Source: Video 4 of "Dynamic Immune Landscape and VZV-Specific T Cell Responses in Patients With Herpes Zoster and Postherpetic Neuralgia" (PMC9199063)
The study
The authors profile blood immune cells from patients with shingles, with or without lasting pain afterwards, and measure the cytokines released when these cells meet viral peptides. In a separate cell culture test, they add the cytokine TNF-α to a cell line derived from dorsal root ganglion (DRG) neurons.

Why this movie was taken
It is one of four calcium recordings (PBS control and three TNF-α doses); this one is the highest dose, 500 ng/mL. ND7/23 cells were differentiated for 3 days with cAMP and NGF, then loaded with the calcium dye Fluo-4 AM (green, brighter when cytosolic calcium rises). Green is overlaid on a grey bright-field image; single panel, confocal time-lapse. The methods give seven baseline readings before the stimulus, then one reading per second for 300 s; the file has 81 frames, so its exact timing is unsure. The two frames checked show no clock or scale bar, and the frame of addition is not known.

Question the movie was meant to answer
Does the calcium signal in these cells change during the recording with TNF-α, and if so when and in which cells?

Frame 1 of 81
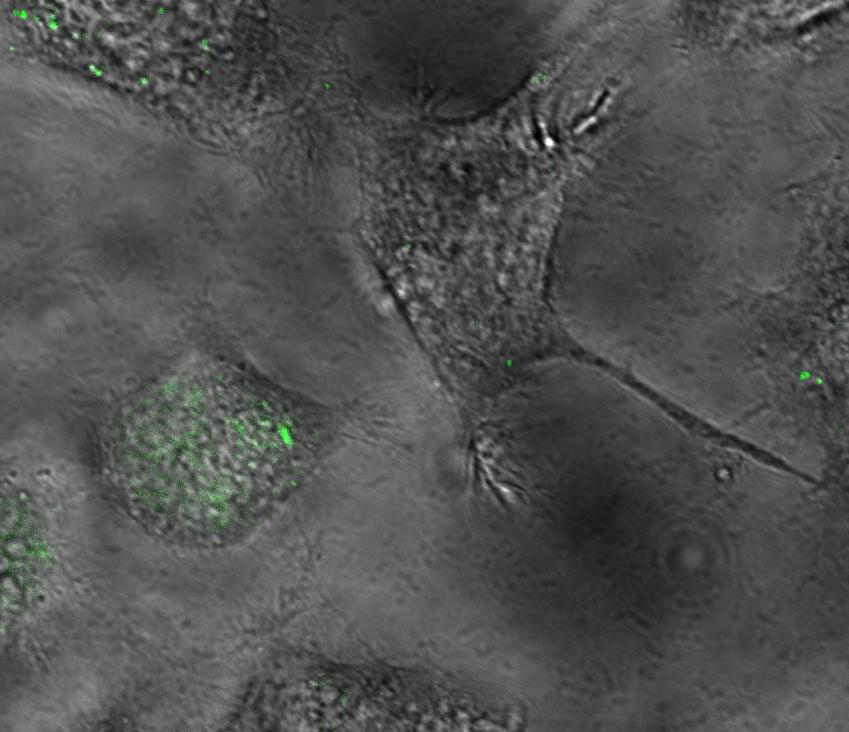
These sensory-neuron-like ND7/23 cells, a hybrid of mouse neuroblastoma and rat DRG neurons, appear mostly at low cytosolic calcium, with clear differences between cells. cAMP and NGF push them toward a neuronal form, and the central cell shows it: a broad, granular body drawn out into a long, thin neurite. Neurons generally hold resting calcium near 100 nM by pumping it out across the plasma membrane and into the ER; it rises when membrane channels open or the ER releases its store. The experiment asks whether TNF-α disturbs that balance. In other DRG work, TNF-α acting through TNFR1 sensitises sodium channels and TRPV1 via kinases such as p38, so any calcium effect could be indirect and delayed rather than immediate.

The rounded cell and its neighbour at the field edge carry diffuse, patchy Fluo-4 signal through their bodies, while the neurite-bearing cell is nearly dark. The brighter pair may have higher resting calcium, but Fluo-4 intensity also depends on loading and cell thickness. The small bright spots, including one near the rounded cell's margin, are probably dye trapped in organelles, though a local calcium rise is possible. This is presumably baseline; one frame cannot show a response.

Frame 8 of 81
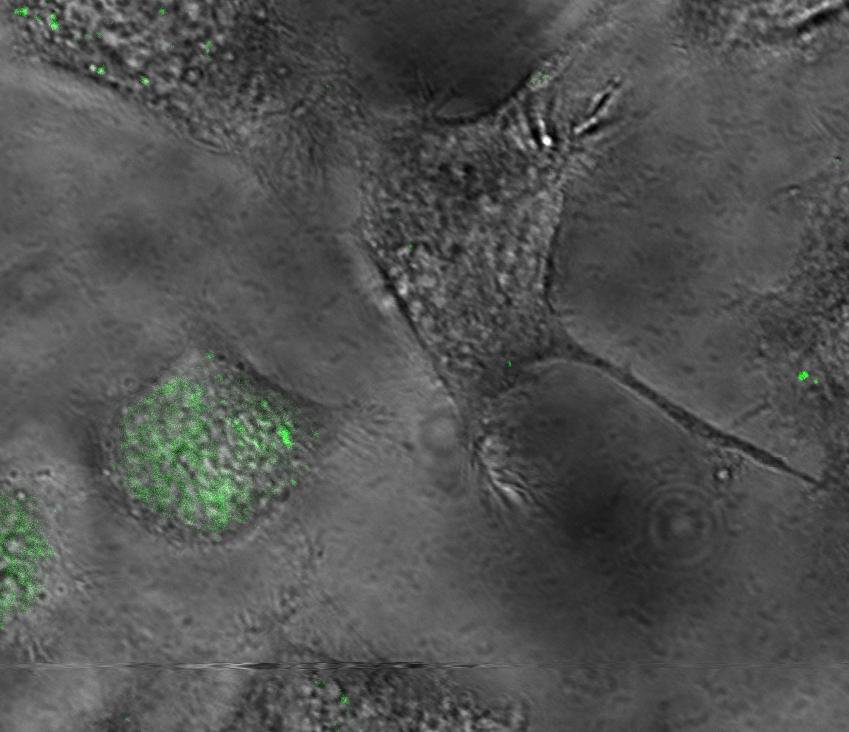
Cytosolic calcium is probably rising in the rounded cell and its edge neighbour, and it began before anything disturbed the culture. Their diffuse Fluo-4 signal climbs by roughly half or more from frame 1 to frame 7, then steps up by about another third across both bodies at frame 8. The neurite-bearing cell stays dark, and the bright spots here and in other cells do not brighten, which argues against a general gain in detection and supports dye trapped in organelles.

The lowest part of the frame 8 bright-field scan is distorted and shows a shifted slice, suggesting a jolt late in the scan. Coming after seven frames, it fits the start of TNF-α addition, though that is inference. The granules in the rounded cell's upper body keep their pattern, so focus explains little of its step; if the scan runs downward, that part was imaged before the visible jolt.

The slow climb therefore cannot be a response to the addition. Spontaneous entry through already active channels, or a response to illumination, could produce it. The extra step is also early for kinase-driven sensitisation; stretch-sensitive channels or ER release are possible.

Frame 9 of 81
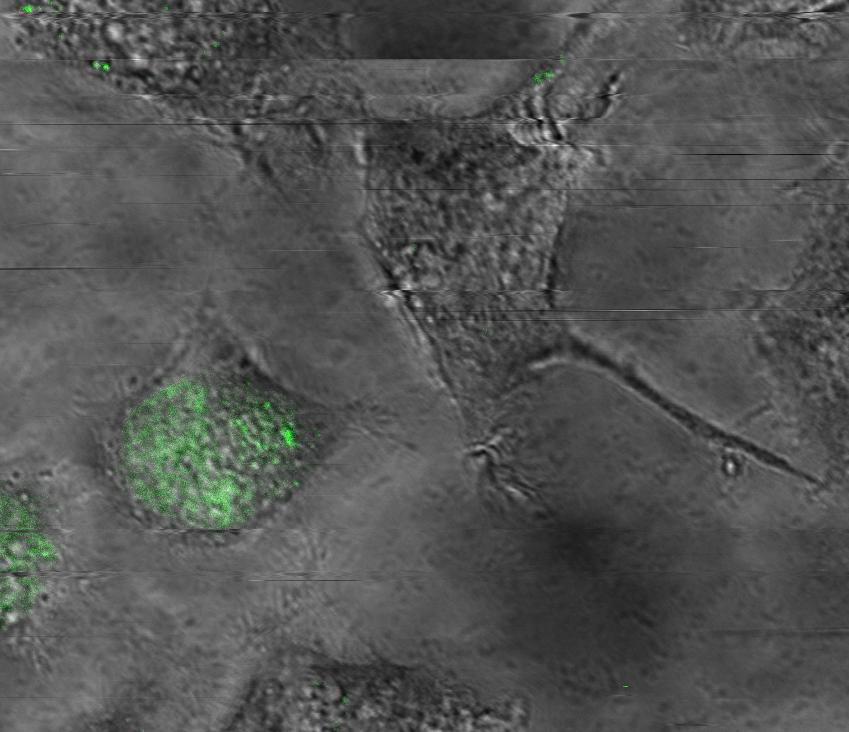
The rounded cell and its edge neighbour hold the higher Fluo-4 signal they reached at frame 8, the rounded cell perhaps slightly brighter, so cytosolic calcium may still be up. The neurite-bearing cell's body remains almost dark, with no sign of a calcium rise.

The culture is now being physically disturbed. Distortion bands cross the whole scan and the cells' bright-field outlines change, which strengthens the case that TNF-α is being added across frames 8 and 9. The study's PBS and lower-dose recordings show the same kind of disturbance at about this point, after six to eight steady frames, as a common addition step would. Focus has shifted too: a small patch beside the neurite-bearing cell's upper margin brightens while the right-hand cell's spot and several in the upper-left cell fade, so these opposite changes need not be calcium, and any small gain in the rounded cell is equally uncertain.

Fluid movement can itself let calcium into cells. DRG neurons express Piezo1 and Piezo2, channels opened by mechanical force (PMC7313462), though whether these ND7/23 cells use them is unknown. A rise during addition therefore cannot be credited to TNF-α receptor signalling.

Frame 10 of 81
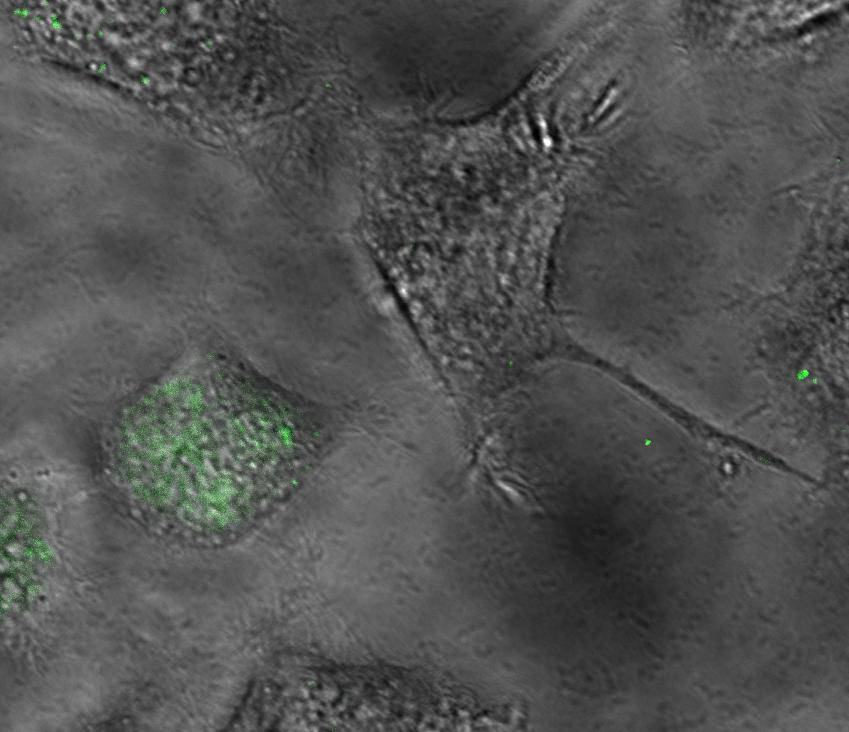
The rounded cell and its edge neighbour lose most of the rise seen at frames 8 and 9 as the disturbance passes. Their diffuse Fluo-4 signal falls by nearly a third in one frame, back to about its level at frame 7. Cytosolic calcium may be falling as plasma-membrane and ER pumps clear it, which would suit a brief mechanical response to the added fluid. A change of optical plane is a strong alternative, because granules and margins have changed in bright field, the spot at the rounded cell's margin dims as well, and other small spots have moved in or out of view: the patch by the neurite-bearing cell's upper margin is gone, while those in the upper-left and right-hand cells reappear.

The neurite-bearing cell keeps its attachments and neurite, and its body stays dark, so it shows no detectable calcium response to the disturbance. If TNF-α has just arrived, these cells show no immediate, shared calcium surge; a slower receptor-driven effect remains possible.

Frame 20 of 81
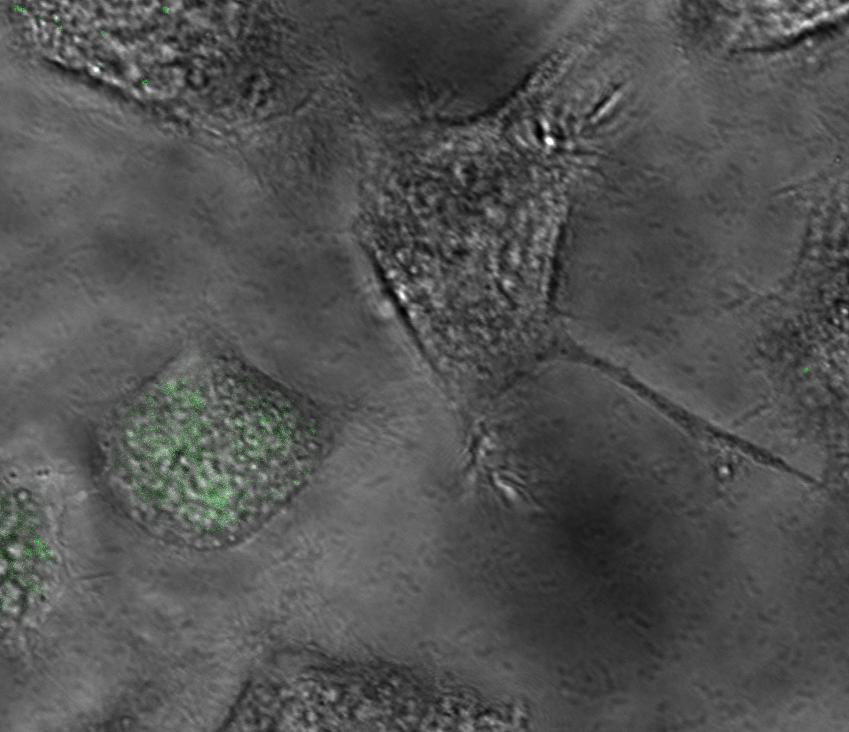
Fluo-4 signal drains slowly from the rounded cell and its edge neighbour, with no second calcium rise. It falls gradually and keeps the same patchy distribution in the rounded cell's body. Pumps and mitochondria clearing a small calcium load would give such a decline, which would suit a transient response to fluid addition.

However, the bright spots fade over the same interval: the one near the rounded cell's margin, those in the upper-left cell, and the patch in the right-hand cell, which shrinks to a trace. If these are trapped dye, as suggested earlier, calcium clearance should not dim them all together. Focus drift, which the changing granule contrast supports, or bleaching therefore probably accounts for part of the loss.

The neurite-bearing cell stays dark with its neurite intact, so no detectable calcium wave enters or spreads along it. If TNF-α is present, these cells still show no rise attributable to it; slower kinase-driven sensitisation could proceed without raising resting calcium.

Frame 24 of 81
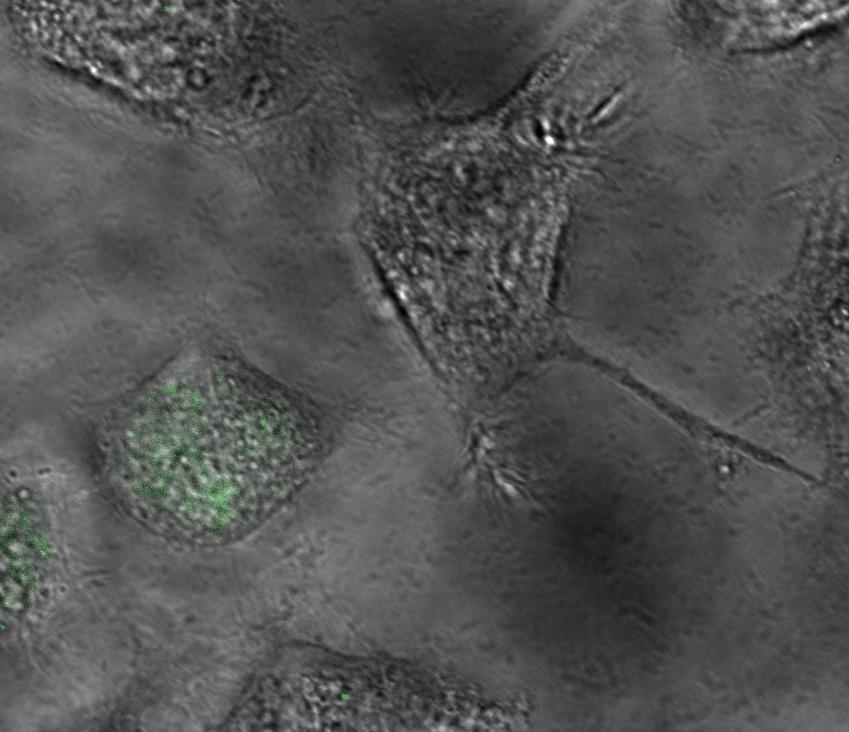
Cytosolic calcium stays essentially level in the rounded cell and its edge neighbour, with no renewed rise. Their Fluo-4 signal is nearly steady through frame 23, so calcium entry and leak are probably close to balanced by pumping. At frame 24 the rounded cell's lower patch looks slightly stronger, but its pattern is unchanged and the gain is too small to call a response.

That same frame brings a different optical slice through the lower third of the field only: granules change in the lower cell and the edge cell's lower part, and the lower cell's margin shifts, while the upper-left and neurite-bearing cells keep their pattern. The scan probably caught a new disturbance partway through, much as it did at frame 8. A bright spot appears in the lower cell and another at the edge cell's lower margin, where dye-filled organelles moving into focus explain them better than local calcium release.

The neurite-bearing cell remains dark. If TNF-α was added around frames 8 and 9, it has produced no detectable calcium rise in any cell over the frames since.

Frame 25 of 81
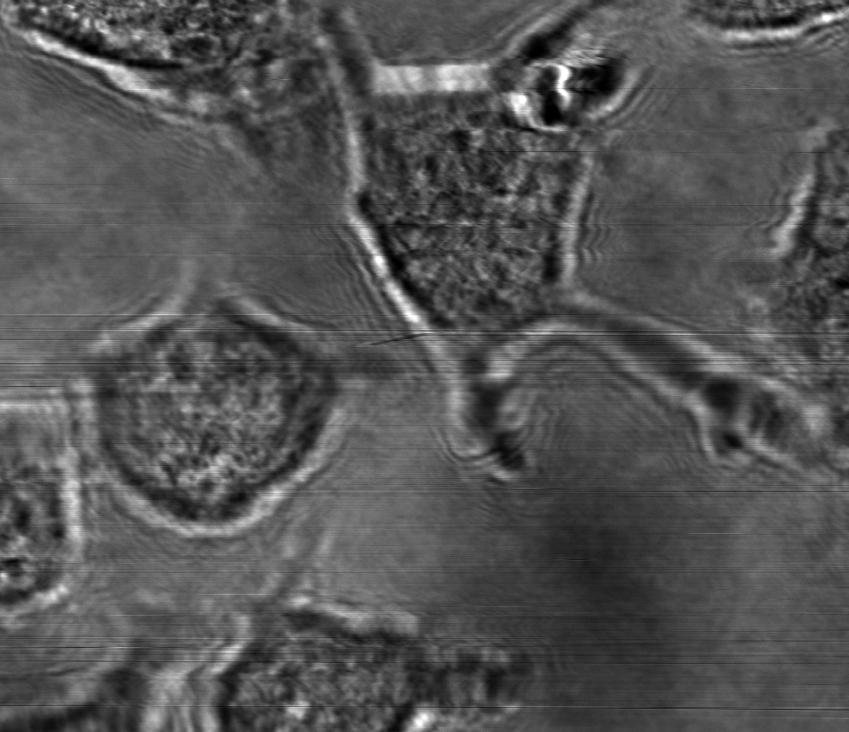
The cells have been strongly jolted, and their calcium cannot be read at this moment. Fluo-4 signal disappears within one frame from the rounded cell, its edge neighbour and the small spots alike. Calcium pumps would not clear every compartment together. The confocal plane has probably left the cell bodies: streaks cross the scan, the cells shift slightly together, and wide halos ring every margin. The neurite's apparent thickening is therefore likely defocus rather than swelling, and the cells keep their arrangement and attachments, so nothing suggests lysis or detachment.

This disturbance is larger than the one at frames 8 and 9, but the earlier one remains the better candidate for addition, because the study's other three recordings are disturbed at frames 7 to 10. The PBS and 250 ng/mL recordings show no later jolt like this one. The cells have therefore probably had TNF-α for about 16 frames and are now receiving a second mechanical stimulus, whether a knock, further pipetting or mixing. Any response can be judged only once the original plane returns.

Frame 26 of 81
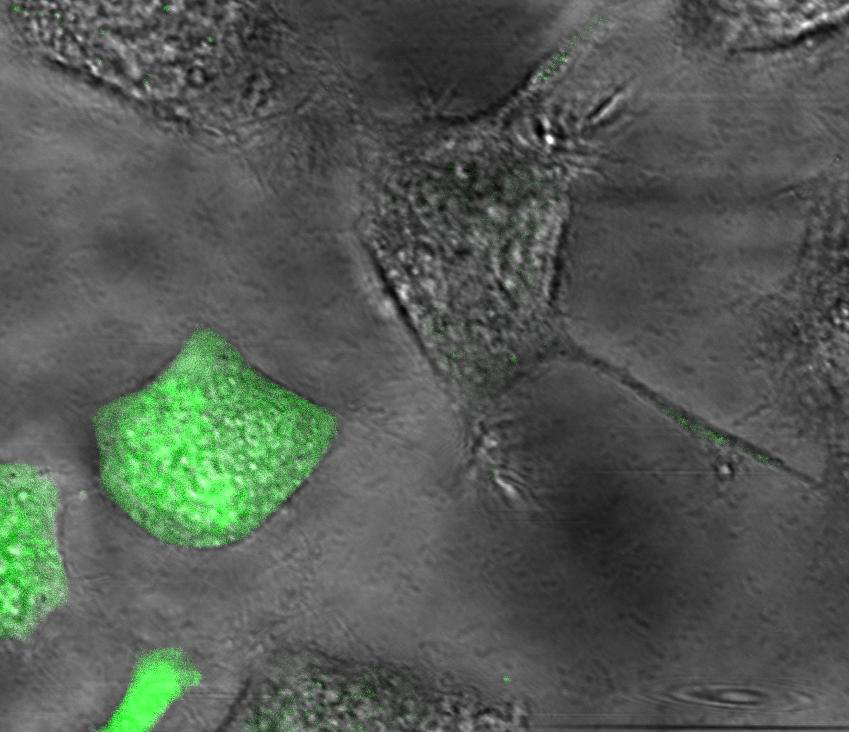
Cytosolic calcium has risen sharply in the rounded cell and its edge neighbour. Fluo-4 signal returns right after the jolt at more than ten times its earlier displayed level and fills both bodies out to their margins, where it had been patchy. A process of another cell at the lower edge, dark until now, is brighter still and mostly at the display limit. Calcium entering through the plasma membrane, or released from ER and spreading through the cytosol, could fill cells this way. The neurite-bearing cell gains only faint signal in its body, neurite and upper process, the lower cell is just beginning to light up, and other bodies stay nearly dark, so the response is very uneven.

Focus does not explain the rise: the granules have returned almost to their frame 23 pattern, so the plane is nearly the same. The thin neurite confirms that its thickening at frame 25 was defocus. Because TNF-α was probably added around frames 8 and 9, with no rise since, the jolt is the more direct trigger. Stretch-activated channels could respond this fast, and mechanically disturbed cells also release ATP (PMC5610203), which raises calcium through purinergic receptors. TNF-α may have sensitised the cells beforehand, but nothing here reports that.

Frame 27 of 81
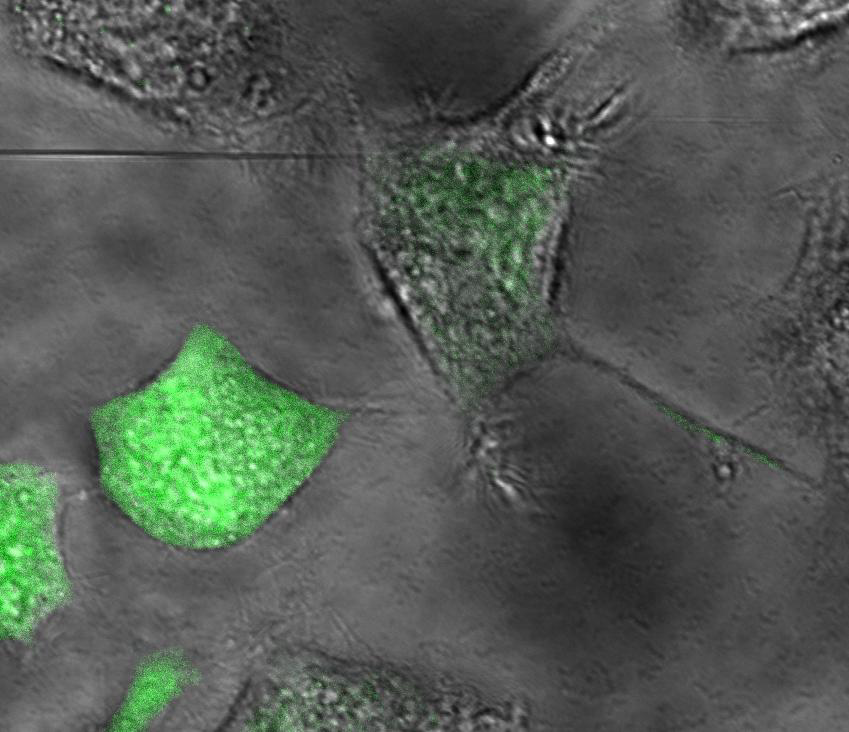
Cytosolic calcium is probably now rising in the neurite-bearing cell, which had kept a nearly dark body until now. Diffuse Fluo-4 signal appears through its body, strongest in the upper part and along the margin on the neurite side, while the neurite itself gains little. That pattern suggests calcium entry or ER release in the soma rather than a wave arriving along the neurite, though one frame cannot show direction. The rounded cell also brightens modestly, mainly toward its upper and side corners, and its edge neighbour holds its level, so the rise has lasted beyond the jolt.

Focus remains a competing cause: a disturbance streak crosses the scan near the top of the newly lit body, and the lower-edge process and the upper process both dim as the bodies gain. A plane moving out of thin processes into thicker cytoplasm could do this. The neurite-bearing cell's largely unchanged outline favours some real calcium rise, delayed relative to its neighbours, but shear and TNF-α remain inseparable here.

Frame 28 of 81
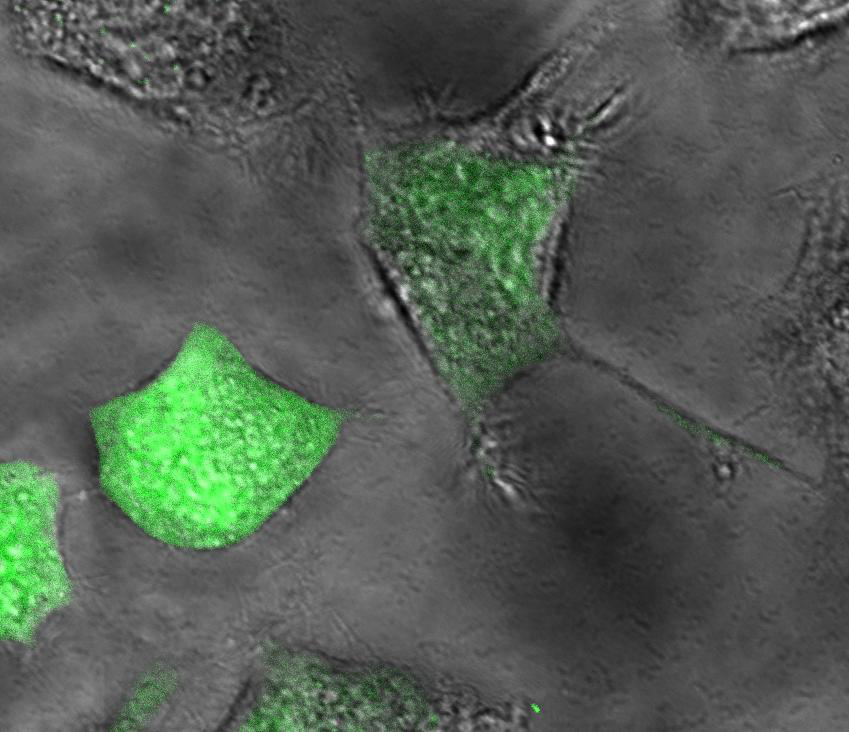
Cytosolic calcium probably continues to climb in the neurite-bearing cell, and the lower cell now joins it clearly. In the neurite-bearing cell, Fluo-4 signal more than doubles, strengthening across the upper body and reaching the opposite margin and the tapered lower end; the lower cell's body gains as steeply. The neurite gains nothing, which still favours a source in the soma: channel entry there or ER release. The rounded cell and its edge neighbour are also still rising, by about a sixth and a quarter, so influx or ER release continues to exceed clearance in the cells that rose first.

The scan streak is gone and bright-field detail is almost unchanged, so a large focus jump is less likely here. However, the lower-edge process loses most of its signal, a fall that began at frame 27. A thin process can clear calcium quickly because pump-bearing membrane encloses little cytosol, so it may have had an earlier and briefer transient; a small rise of the plane away from it could contribute. The staggered spread among cells fits unequal sensitivity to a shared stimulus, without showing whether TNF-α changed that sensitivity.

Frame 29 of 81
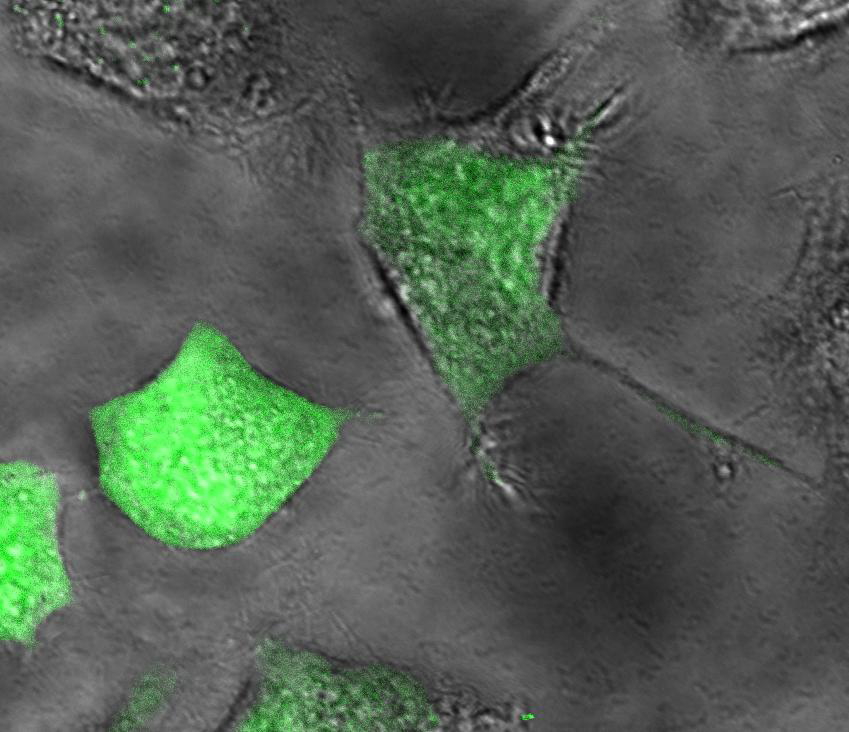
Cytosolic calcium is still climbing in the neurite-bearing cell, and focus change is now a weaker explanation. Fluo-4 signal strengthens through its body for a third consecutive frame, again most in the upper part and along the neurite-side margin, while bright-field granules and margins stay almost the same. Its short upper process and the tail at its lower tip also gain signal. A plane rising into thicker cytoplasm should have dimmed such thin processes, so calcium is probably spreading from the soma into them, or entering there too. The long neurite changes little.

The lower cell also brightens, and the rounded cell gains slightly, including along its thin side process. The lower-edge process keeps fading, so not every compartment shares the rise.

A climb over several frames after the jolt suggests that influx or ER release is still outpacing clearance. That fits a sustained stimulus, but a slow shear-triggered response would look similar.

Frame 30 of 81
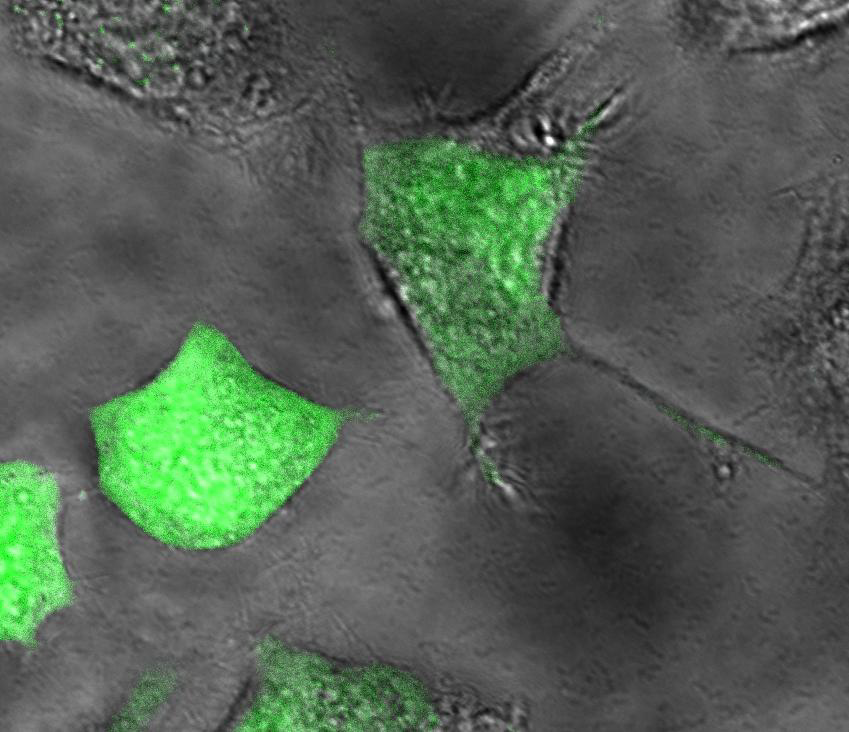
Cytosolic calcium is probably still rising in the neurite-bearing cell, more slowly than before. Its Fluo-4 signal gains about a quarter in this frame and fills more evenly toward the corner away from the neurite, while the pattern stays the same: strongest in the upper part and weaker in the tapered lower body. A fixed pattern that brightens as a whole suggests calcium is rising through a connected cytosol. The upper body's lead may therefore reflect thicker cytoplasm or more dye, so my earlier reading of it as evidence for a somatic source was too strong.

The short upper process strengthens too, while the long neurite does not change. The lower cell climbs steeply, the rounded cell and its edge neighbour still gain a little, and the lower-edge process begins to brighten again. With bright-field detail steady, influx or ER release probably still exceeds clearance. The upper-left cell, where only spots were visible, now shows those spots multiplying together with faint diffuse signal between them, so it probably joins the response weakly and late. Responsiveness remains uneven, and the movie cannot show whether TNF-α contributes to a rise that follows the jolt.

